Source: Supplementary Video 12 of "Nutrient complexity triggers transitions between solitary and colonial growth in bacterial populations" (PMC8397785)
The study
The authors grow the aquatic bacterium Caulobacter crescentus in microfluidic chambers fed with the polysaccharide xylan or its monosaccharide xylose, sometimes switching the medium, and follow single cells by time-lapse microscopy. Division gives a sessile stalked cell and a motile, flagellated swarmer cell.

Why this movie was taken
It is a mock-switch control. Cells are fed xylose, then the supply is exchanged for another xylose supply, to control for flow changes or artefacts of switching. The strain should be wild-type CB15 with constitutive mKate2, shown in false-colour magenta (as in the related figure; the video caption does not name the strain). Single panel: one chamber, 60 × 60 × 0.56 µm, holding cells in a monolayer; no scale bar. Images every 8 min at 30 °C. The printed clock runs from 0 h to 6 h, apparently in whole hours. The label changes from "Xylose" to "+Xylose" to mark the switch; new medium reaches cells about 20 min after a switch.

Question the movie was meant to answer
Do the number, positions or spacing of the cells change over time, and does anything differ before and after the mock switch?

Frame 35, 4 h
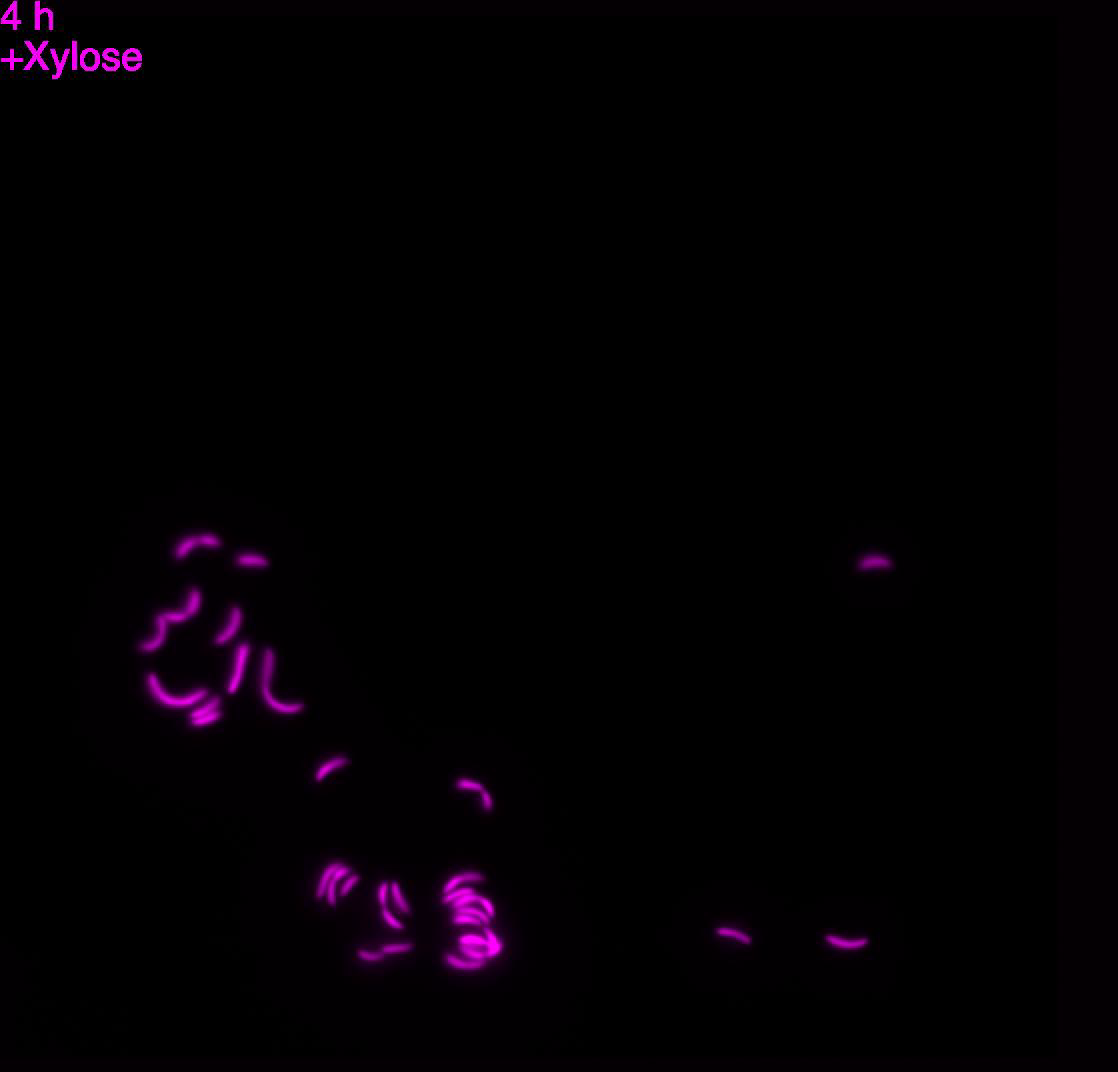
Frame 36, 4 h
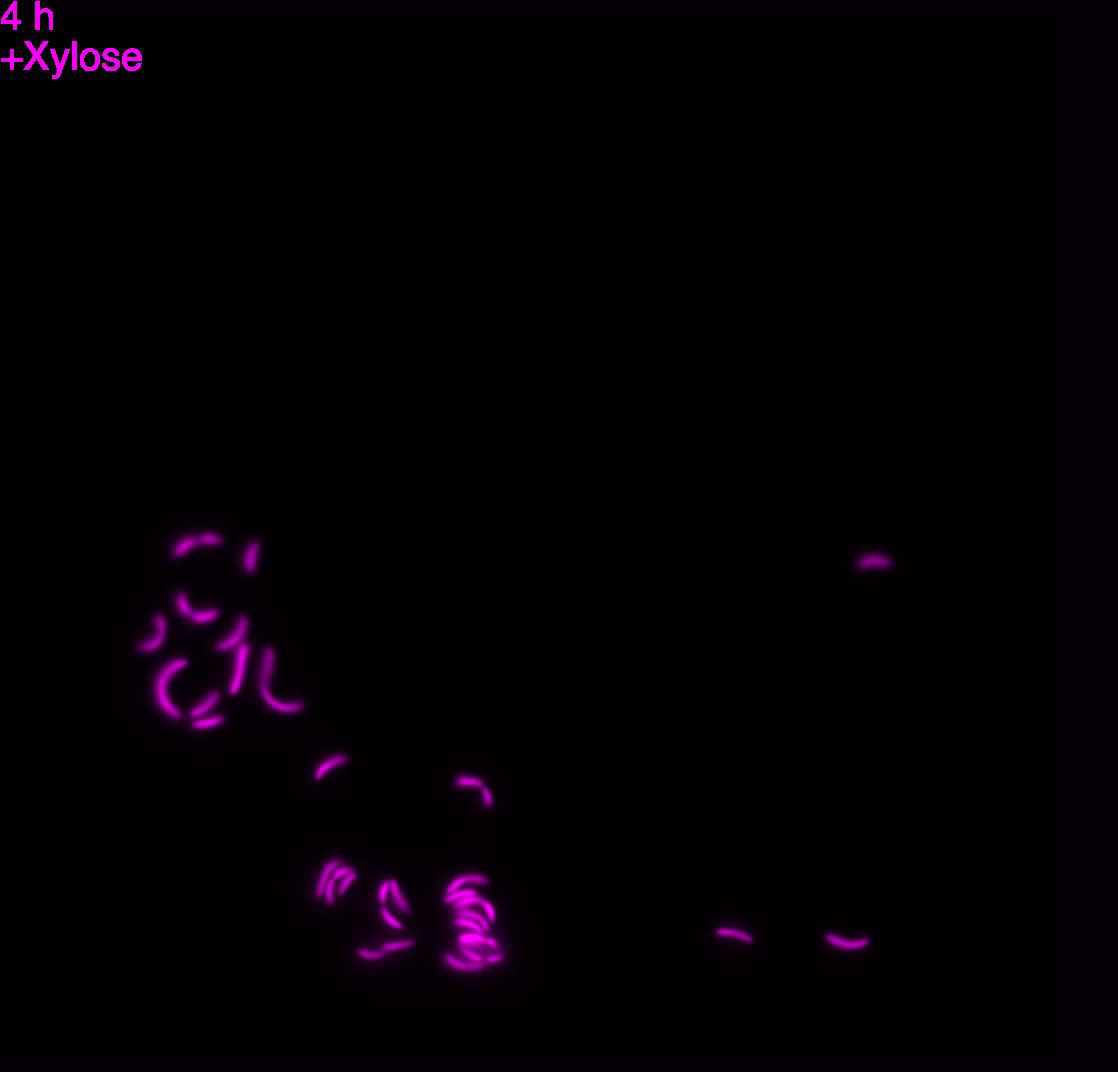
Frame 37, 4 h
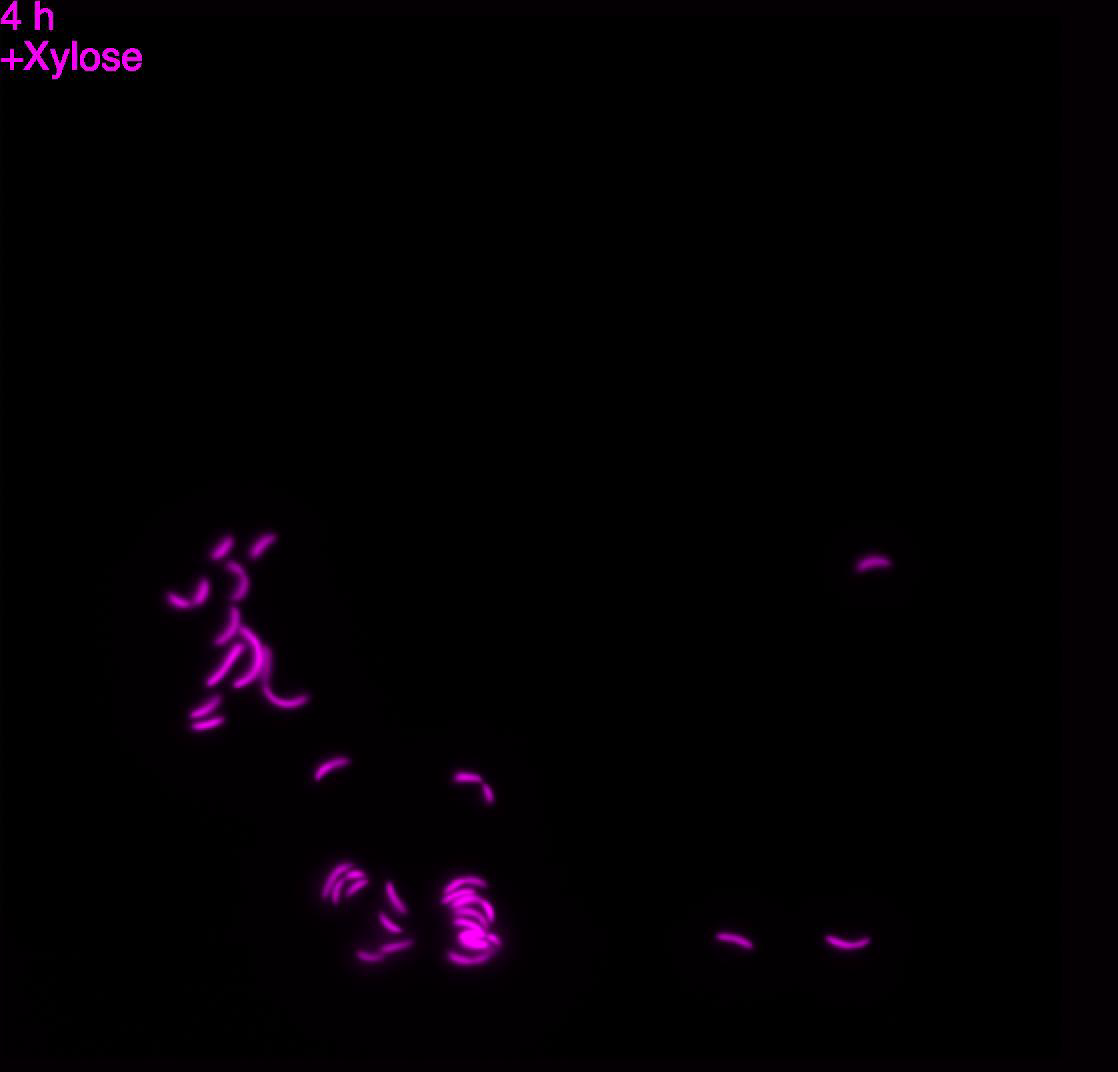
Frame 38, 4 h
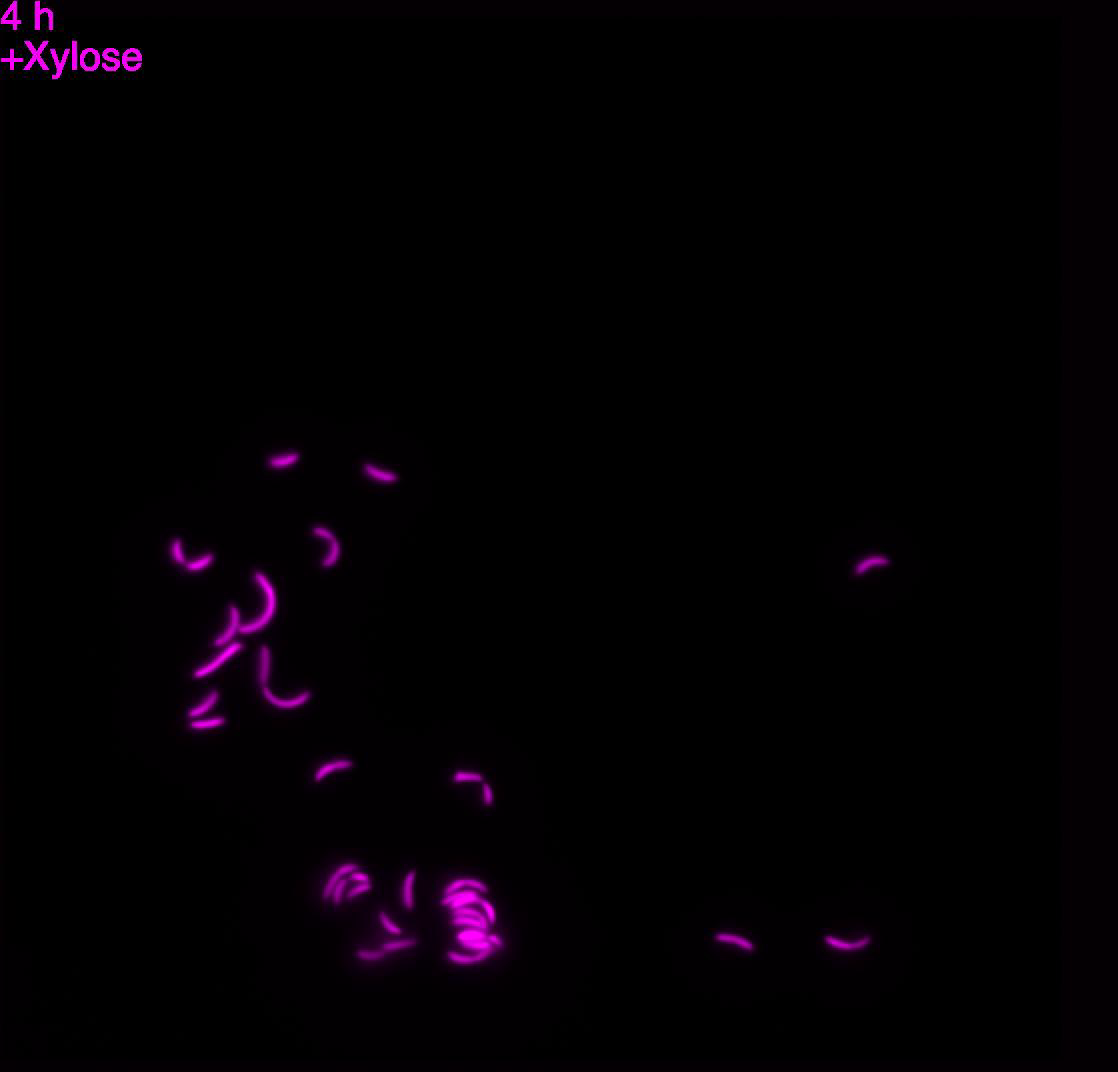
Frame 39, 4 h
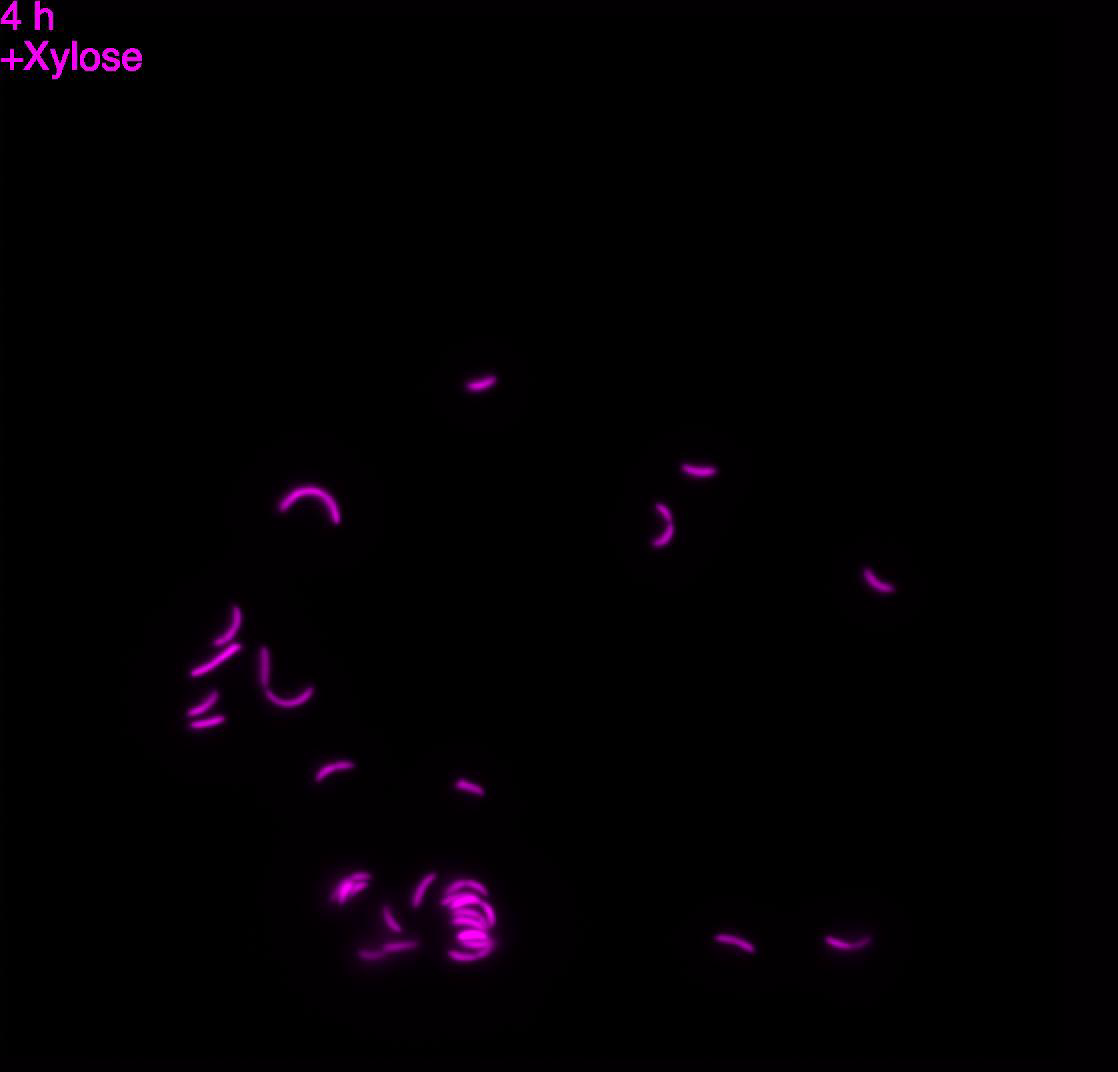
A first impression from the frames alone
Established cells of one group detach together just after the mock switch. The frames show the top cells and the arched, joined and long curved cells of the upper group turn, shift and scatter within about four frames of the label change. Most have left by frame 42. The two top sites had been held through earlier divisions, so this is more than shedding of newborn swarmers. The short pair only a few micrometres away, the stack and the lower-edge cells stay. It is established that a mature holdfast resists flow strongly. I infer a local loss of hold, for example cells wedged against the ceiling or stuck to each other, or a shared weak anchor failing. Part of the movement begins before the new medium is due, which favours a pressure or flow pulse over a chemical cue. One chamber cannot establish the cause.

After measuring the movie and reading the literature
Settled bacteria scatter after a mock medium swap
In the one control movie where bacteria went from one sugar supply to the same sugar, one settled group scattered within about an hour of the swap while most cells elsewhere stayed put; a physical disturbance from changing the supply is the likeliest cause, but this is untested.

First, what is missing. The cause cannot be tested from these files: no beads, pressure record, holdfast stain or sister xylose mock chamber. The nearest repeats came out negative, 0 of 2 (videos 10 and 11). This is one event in one movie.

What is seen is solid. Caulobacter on xylose normally keeps a stalked mother in place while daughters leave. In this control the upper-left group scatters instead. Two top cells had kept their sites through divisions, one from the start and one from about frame 17. After the label changes at frame 35 they turn and go, with curved, joined and long cells. Loss per step is 0.36-0.37 at frames 37, 38, 39 and 41, against at most 0.24 earlier. Seven objects become two. Fixed cells barely shift, so drift is excluded, though brightness and sharpness changed locally.

The first reader thought nothing else moved. Outside the group, 2 of 7 sites did: a cell about 37 um away turned and a lower-left trio swung and packed, both between frames 38 and 39. Five sites kept their place.

The likeliest cause, inferred, is handling. The authors moved tubing by hand from one syringe to another. A transient, bubble or height change could release weakly held cells. I put this at 55%. Against it: movement is staggered over some 40 minutes rather than one pulse, most sites elsewhere held, a drifting cell may have knocked the right-hand one, and the group was loosening at frames 31-34, before the label. Chance break-up is therefore a real rival, about 30%. Strong motion starts 8-16 min after the label, before the stated ~20 min for medium arrival, but most scattering spans arrival, so a cue in the medium is not excluded.

Unswitched xylose shows isolated established losses (4 of 131 steps) and, in whole-field terms, an equal peak because so few cells are present (0.278). It holds no similar group. Holdfast-lacking cells can stay in place for hours in this device, so staying put does not prove a holdfast.

The paper says control switches elicited no behavioural change and cites this movie. Fig. 5c shows a quieter chamber and Fig. 5f a flat nine-chamber average. One chamber does not overturn that average or the dispersal result. The nearest opened work on lost hold, PMC5362036, concerns mutants in steady flow. What remains new is small: an unreported, probably handling-related group loss, useful as a caution when timing dispersal in single chambers.

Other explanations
1. Chance break-up of a growing, tangled, weakly anchored group near the switch: about 30%. For, seen: rearrangement at frames 15-20 (loss 0.24) and 31-34 before the switch; the object-level detector flags established losses in this movie at 19, 37, 41 and 47, only 2 of 4 in the event window; unswitched video 2 has such losses at 4 of 131 steps. Against: the 0.36-0.37 run has no earlier match; two other sites move within the same half hour.
2. A cue carried by the fresh medium (temperature, oxygen, osmolarity, removal of a secreted factor): about 10%. For: most scattering spans the ~20 min arrival. Against: strong motion at 8-16 min; no step in the xylan mock; nine-chamber mean flat.
3. Drift, focus, display or splice artefact as the whole account: under 3%. For: local sharpness and brightness changes at 38-43. Against: cells cross many micrometres while fixed cells stay.
4. Ordinary swarmer shedding as the whole account: under 3%. Against: long curved and long-resident cells leave.

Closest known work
Nearest opened: PMC8397785 (source, opened). Same movie; reports no mock-switch response, and true dispersal on xylan to xylose (within ~40 min) or on carbon removal. What is left: an unreported group loss in one mock-switched xylose chamber.
PMC5362036 (opened, passages): Caulobacter in microfluidic flow; wild type forms microcolonies with holdfast foci, hfsK mutants drift and their holdfast filaments rupture. Same: loss of hold in a device. Differs: mutants, steady flow, no medium swap.
PMC5801468 (opened, passages): holdfast resists flow; background only.
PMC5460265 (abstract opening only, not opened): bubbles disrupt Pseudomonas biofilm patchily and age-dependently. Differs: species, biofilm, deliberate bubble.
PMC6632054 (abstract opening only, not opened): bubbles entering microfluidic channels can damage cells or delaminate devices; same class of artefact.

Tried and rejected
Boxes for lower clusters in checks were misplaced (thumbnails are cropped), so their region names and the drift values in a check for those boxes are not relied on; a check uses object coordinates. Its printout stops at frame 46.
My claim that the disturbance was chamber-wide is withdrawn: 2 of 7 outside sites moved. My claim that the right cell kept its pose throughout is narrowed: angles were printed for frames 1-2 and 17-38 only, vary with growth and division, and its identity across 38->39 is inferred from length and brightness.
Established-object losses: video 2, 4 steps of 131; NA1000, 12 objects in 10 steps of 132; video 10, 1 of 47; this movie, 4 of 47. These are not per-cell rates, so I drop the claim that NA1000 loses cells more often.
Whole-field loss is unfair to sparse video 2: its peak, 0.278, is higher than this movie's 0.244, with few cells present. No upper-group-sized group exists there to compare. Positive control for the measure: rise from about 0.01 to 0.04-0.07 after carbon removal in video 13.

